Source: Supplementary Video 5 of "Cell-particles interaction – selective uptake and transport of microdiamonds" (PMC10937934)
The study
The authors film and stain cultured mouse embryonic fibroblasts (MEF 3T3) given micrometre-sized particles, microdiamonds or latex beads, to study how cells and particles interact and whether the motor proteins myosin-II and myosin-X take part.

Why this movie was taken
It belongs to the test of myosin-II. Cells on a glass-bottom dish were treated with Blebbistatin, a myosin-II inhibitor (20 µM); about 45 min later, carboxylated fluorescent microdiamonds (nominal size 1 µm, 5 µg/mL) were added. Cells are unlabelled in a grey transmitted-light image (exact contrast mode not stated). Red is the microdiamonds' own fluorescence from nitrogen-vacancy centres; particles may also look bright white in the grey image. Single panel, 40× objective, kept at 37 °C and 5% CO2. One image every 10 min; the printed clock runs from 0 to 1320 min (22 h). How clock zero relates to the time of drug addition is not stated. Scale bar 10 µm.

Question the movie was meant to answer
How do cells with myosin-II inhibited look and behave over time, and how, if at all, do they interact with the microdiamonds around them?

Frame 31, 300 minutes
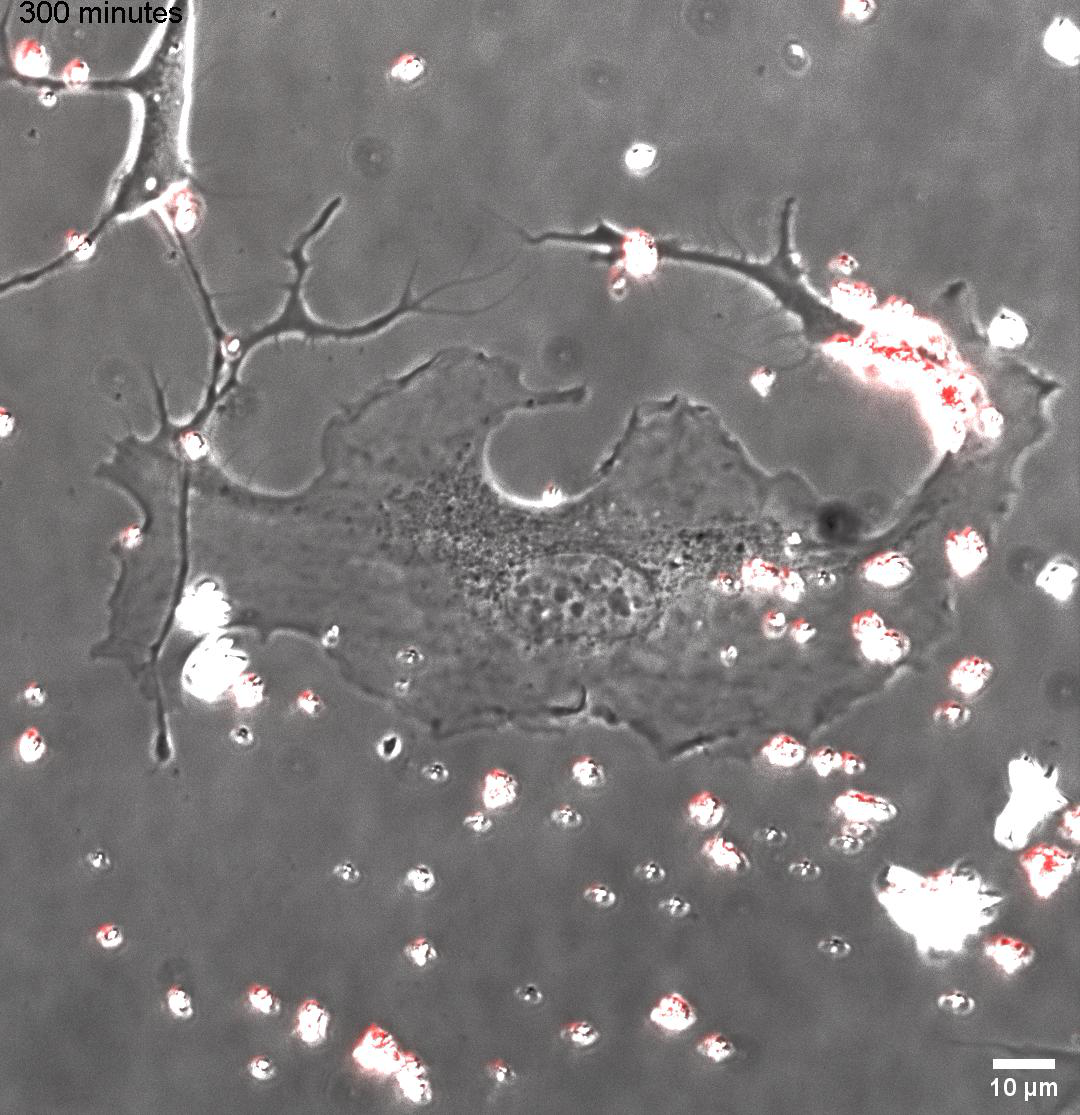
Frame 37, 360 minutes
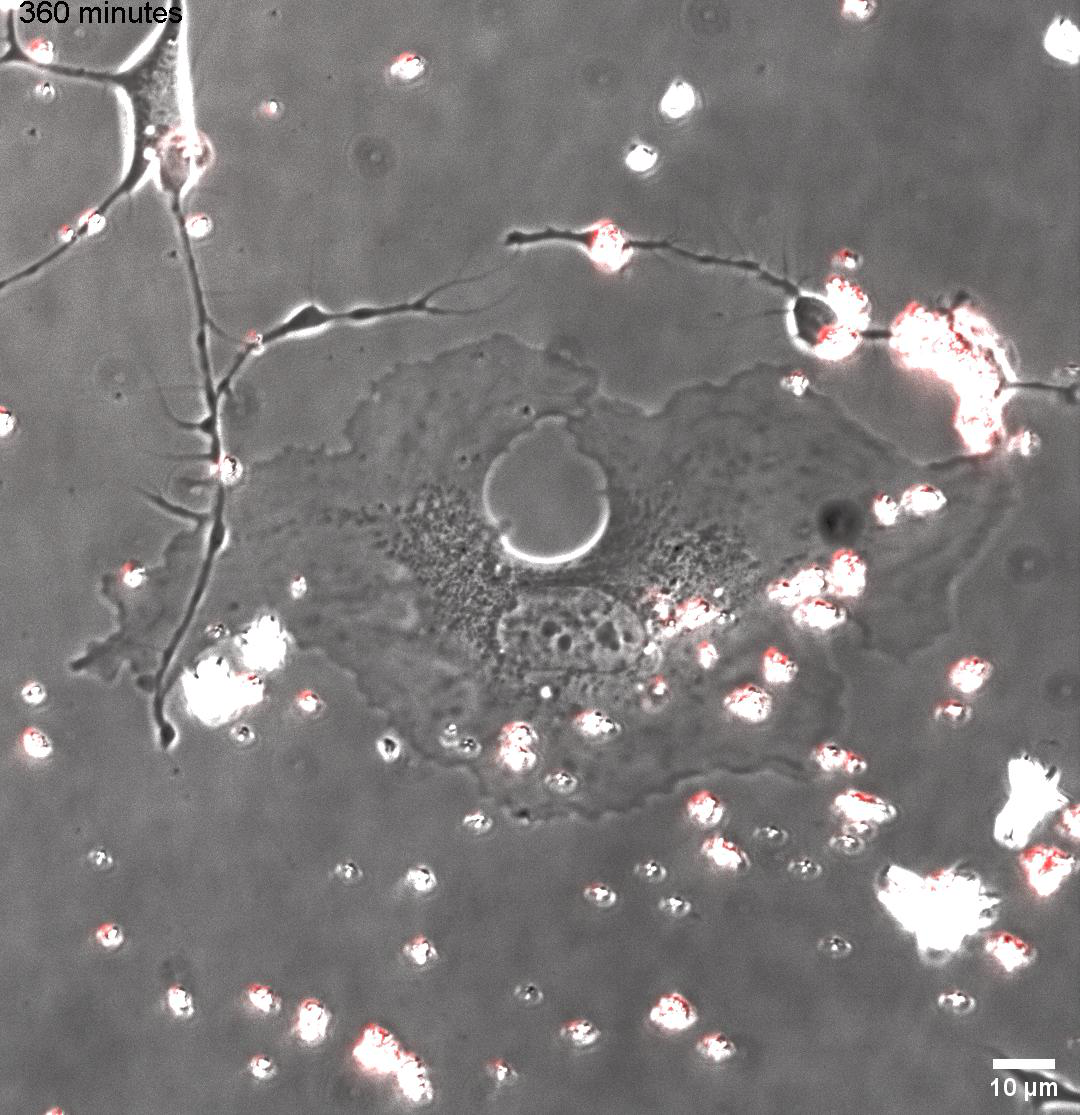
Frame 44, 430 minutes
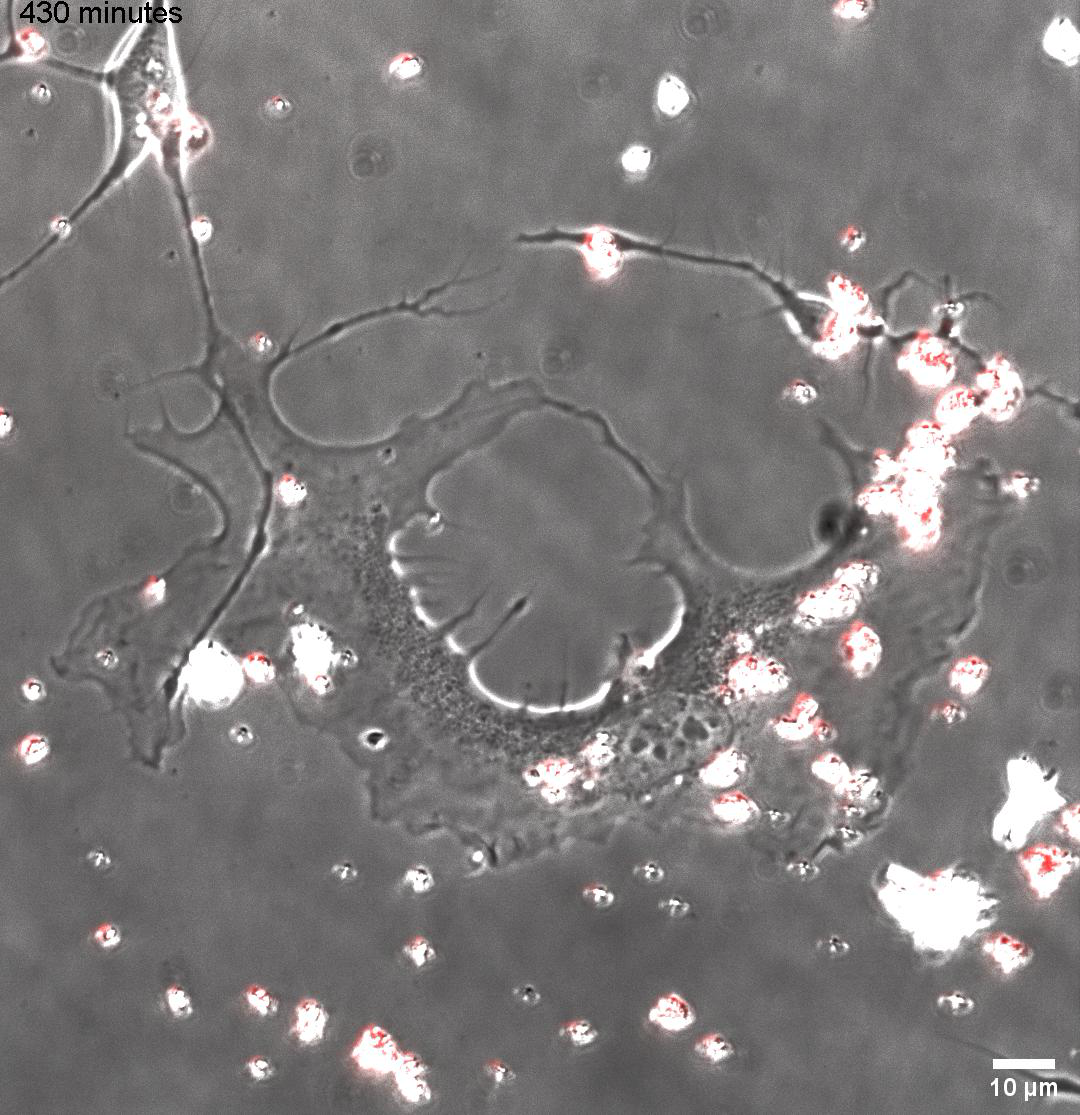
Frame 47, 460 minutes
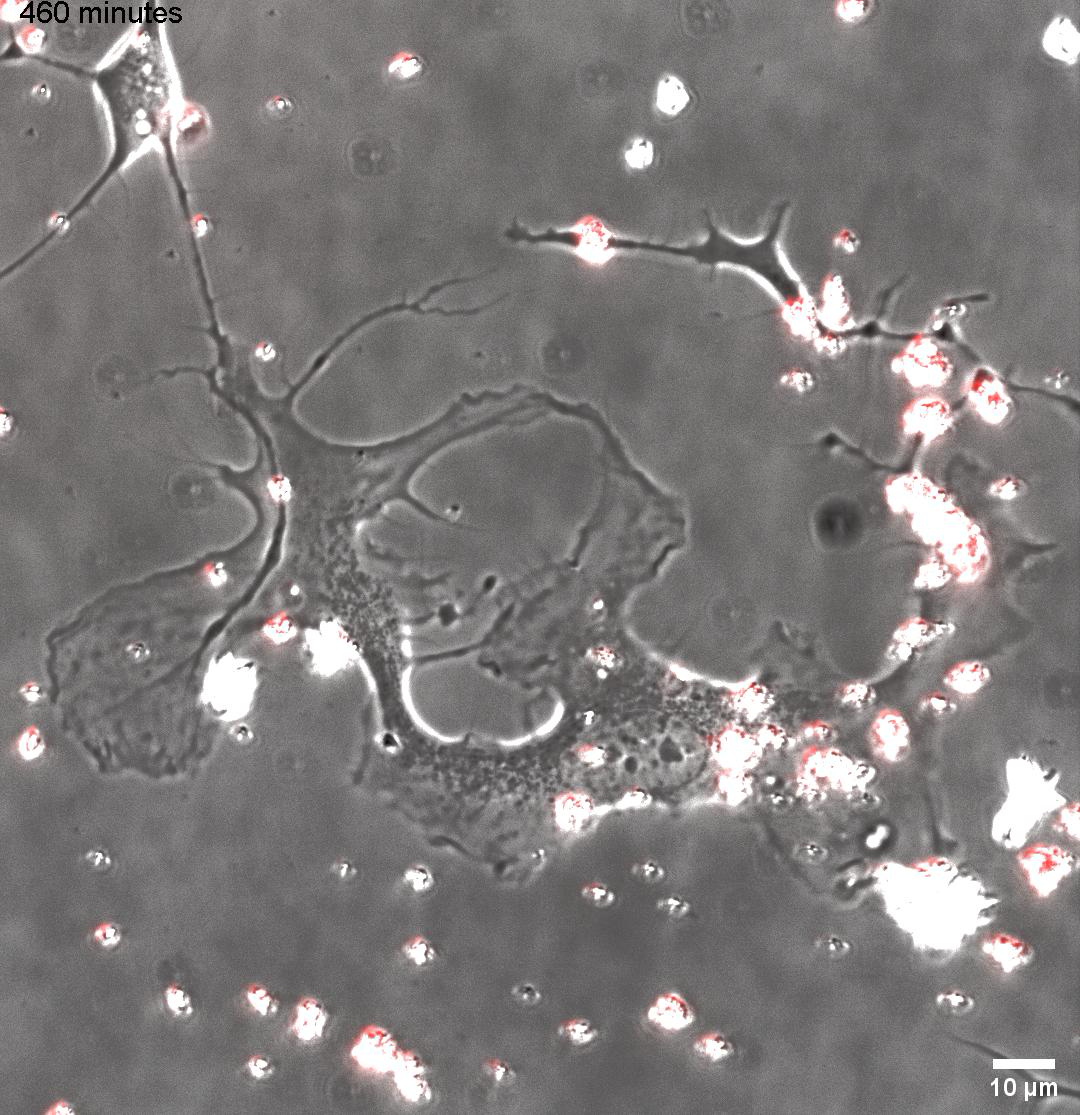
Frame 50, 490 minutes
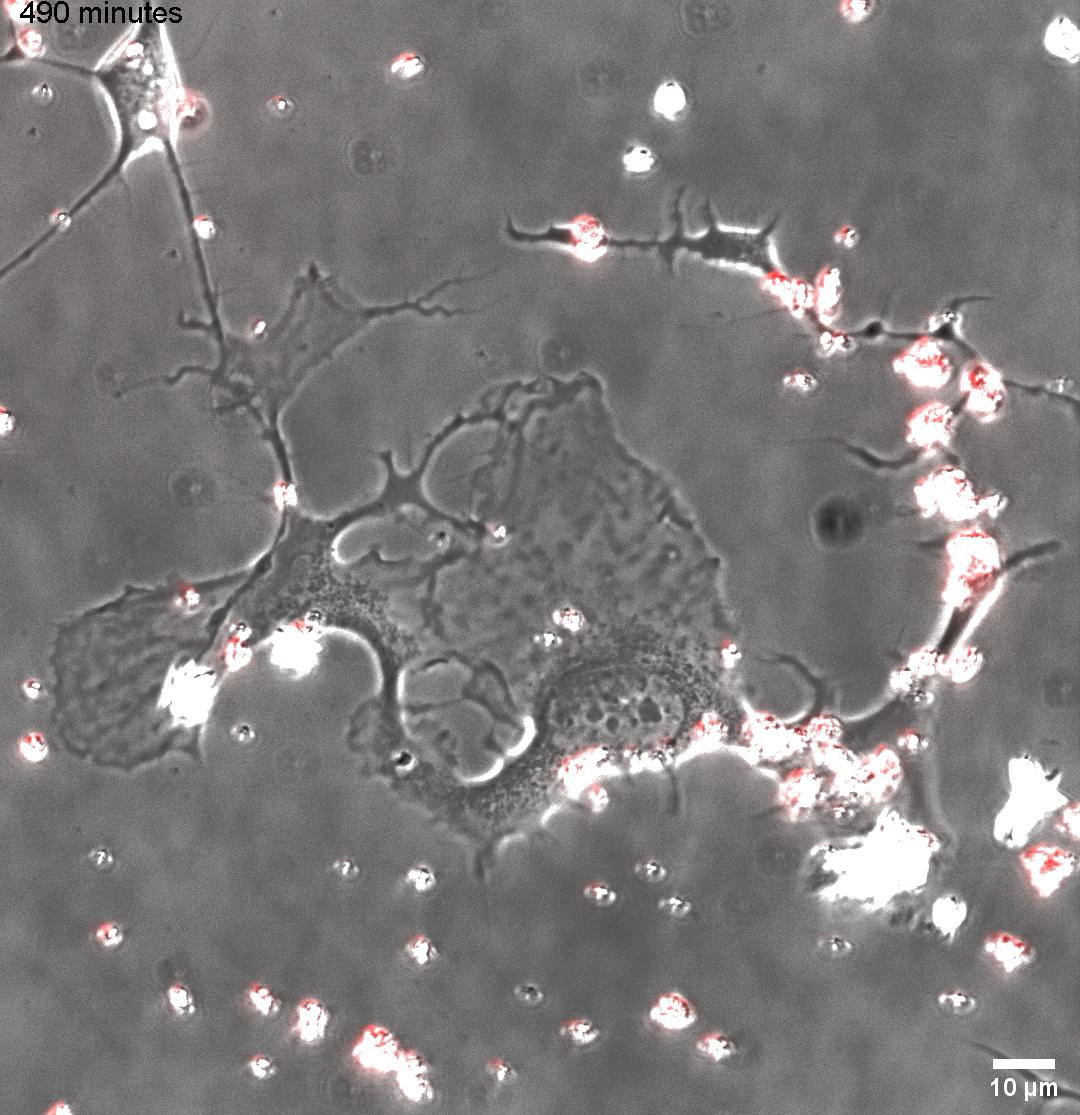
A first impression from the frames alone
The cell closes a notch on itself into a ring, and the hole then opens without the junction parting. Seen: two lobes of the same cell grow round a bay and meet by about 340 min, enclosing a smooth round hole. The hole widens to roughly 50 µm by 430 min while a cytoplasmic bridge still closes it, and lamella later climbs that bridge. Knowledge: some mammalian cells remove self-contacts by membrane fusion, whereas ordinary overlapping edges usually slide or part. Inference: a bridge that survives strong widening suggests the two lobes became continuous, so the cell turned itself into a ring. Low contractility might favour this because edges meet without recoiling. Strong overlap or adhesion between the lobes would look the same here.

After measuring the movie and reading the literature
A fibroblast closes a notch into a ring
Under a myosin-II blocker, one fibroblast twice closed a bay on itself to become a ring, and both times the join held for about two hours while drawn into a thin strand; the movie cannot show whether the lobes truly fused.

Whether the two lobes fused cannot be told here: the tests that would decide it (membrane label, cytosol exchange, fast imaging, closure counts in matched controls) do not exist in these data. What is seen is a self-closure whose join holds, twice in one cell.

In the central blebbistatin-treated fibroblast a bay lies open beside the nucleus from about 260 min. Two lobes of the same cell body advance; at 330 min their tips are about 5 µm apart by eye, and at 340 min they touch with a ruffle and a visible double line. The line fades from view by 360 min. Its contrast falls from 20.8 to 11.6 to 6.3 grey levels, but nearby lamella already gives up to 16.5 in the first of these frames and 18.6 in the last, so this is weak support.

The bay is now a hole inside the cell, which grows from about 193 to about 1,360 µm2 in 100 min and reaches nearly 50 µm across (partly repeated). The closing bridge is drawn into a single dark strand about 1 µm wide, near the optical limit, and does not part in 130 min. Lamella then climbs it and covers much of the hole. The same cell closes a second notch at about 590-620 min, leaving a strand still there at 720 min.

Elsewhere, a bay becomes enclosed in 1 of 3 other blebbistatin movies, the washout movie, while drug is present, with no closed loops in sampled later frames. Two other blebbistatin movies show none, nor do two untreated movies, which last only 3-4 h, less than the time to the first closure here.

Fusion predicts a lost seam and a join that withstands stretching. Durable adhesion of thin flaps predicts nearly the same picture, and a cleft at 370 min and a strand still distinct inside the lamella at 450 min keep it alive. I put fusion at about 45% and adhesion or overlap at about 40%. Hole widening and strands need no special mechanism, as these cells form long extensions.

The drug link is untested, and a review describes myosin-II tension as helping epithelial self-contact fusion (original not available), which runs against it. The paper prints what looks like this cell with the hole open (Fig. 3a, panel 3) and another with closed loops (Supplementary Fig. 8), without discussing either. What is left as new is a plausible, unproven fibroblast case of a known kind of event.

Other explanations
(1) Stable self-adhesion or overlap without fusion (about 40%). For: overlapping edges at frames 35-36, cleft at 38, distinct strand at 46; two thin flaps about 1 µm wide would look identical. Against: no seam seen from frame 37 and no sliding apart in about 2 h.
(2) One lobe leaves a retraction fibre that merely lies against the other (about 15%). For: these cells leave many long fibres. Against: the strand straightens and changes its curve between frames 41 and 45, so it is not pinned along its length.
(3) Tear or transcellular tunnel: rejected, the notch is open in frames 27-34 and closes in 35.
(4) Two cells: unlikely, both lobes are continuous with the same nucleus-bearing body in frames 29-34.
(5) Drift or duplicated frames: rejected.
Drug link (low contractility favours closure): untested. For: loops in drug and not after washout in 1 cell (Video 12). Against: none seen in 2 of 3 other blebbistatin movies; short controls; a review describes myosin II as helping self-contact fusion.

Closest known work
Nearest opened: review PMC13617439 (passages), which describes self-contact membrane fusion in epithelial cells, with Arp2/3 and RhoA-myosin-II tension as complementary effectors, citing Sumida & Yamada 2015. Same: a cell meets itself and the contact is resolved by fusion. Different: epithelial, myosin II active; here 1 fibroblast under blebbistatin with no fusion marker. Left as new: only the case, a fibroblast closing on itself with a durable join; fusion is not shown.
Sumida & Yamada 2015, PMC4318998: tried, not in the open collection.
PMC8185649 (passages): WAVE complex at saddle-curved rims and sealing of transcellular holes; those holes start as tunnels.
PMC5490010 (abstract only): myosin-II cable limits widening of transcellular tunnels; different origin.
PMC10937934 (source paper, opened): same movie, event not described.

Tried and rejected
Tear or tunnel origin (notch visibly open until frame 34). Duplicate frames or drift. Automatic minimum bridge width: masks leak, so the values 0-1.8 µm, including zeros that would mean no bridge, were discarded after viewing and replaced by strand profiles. Granule tracking across the join was not attempted; 10 min steps are too coarse. Literature searches gave no open paper on fibroblast self-fusion, which is a limit of title and abstract search, not proof of absence.

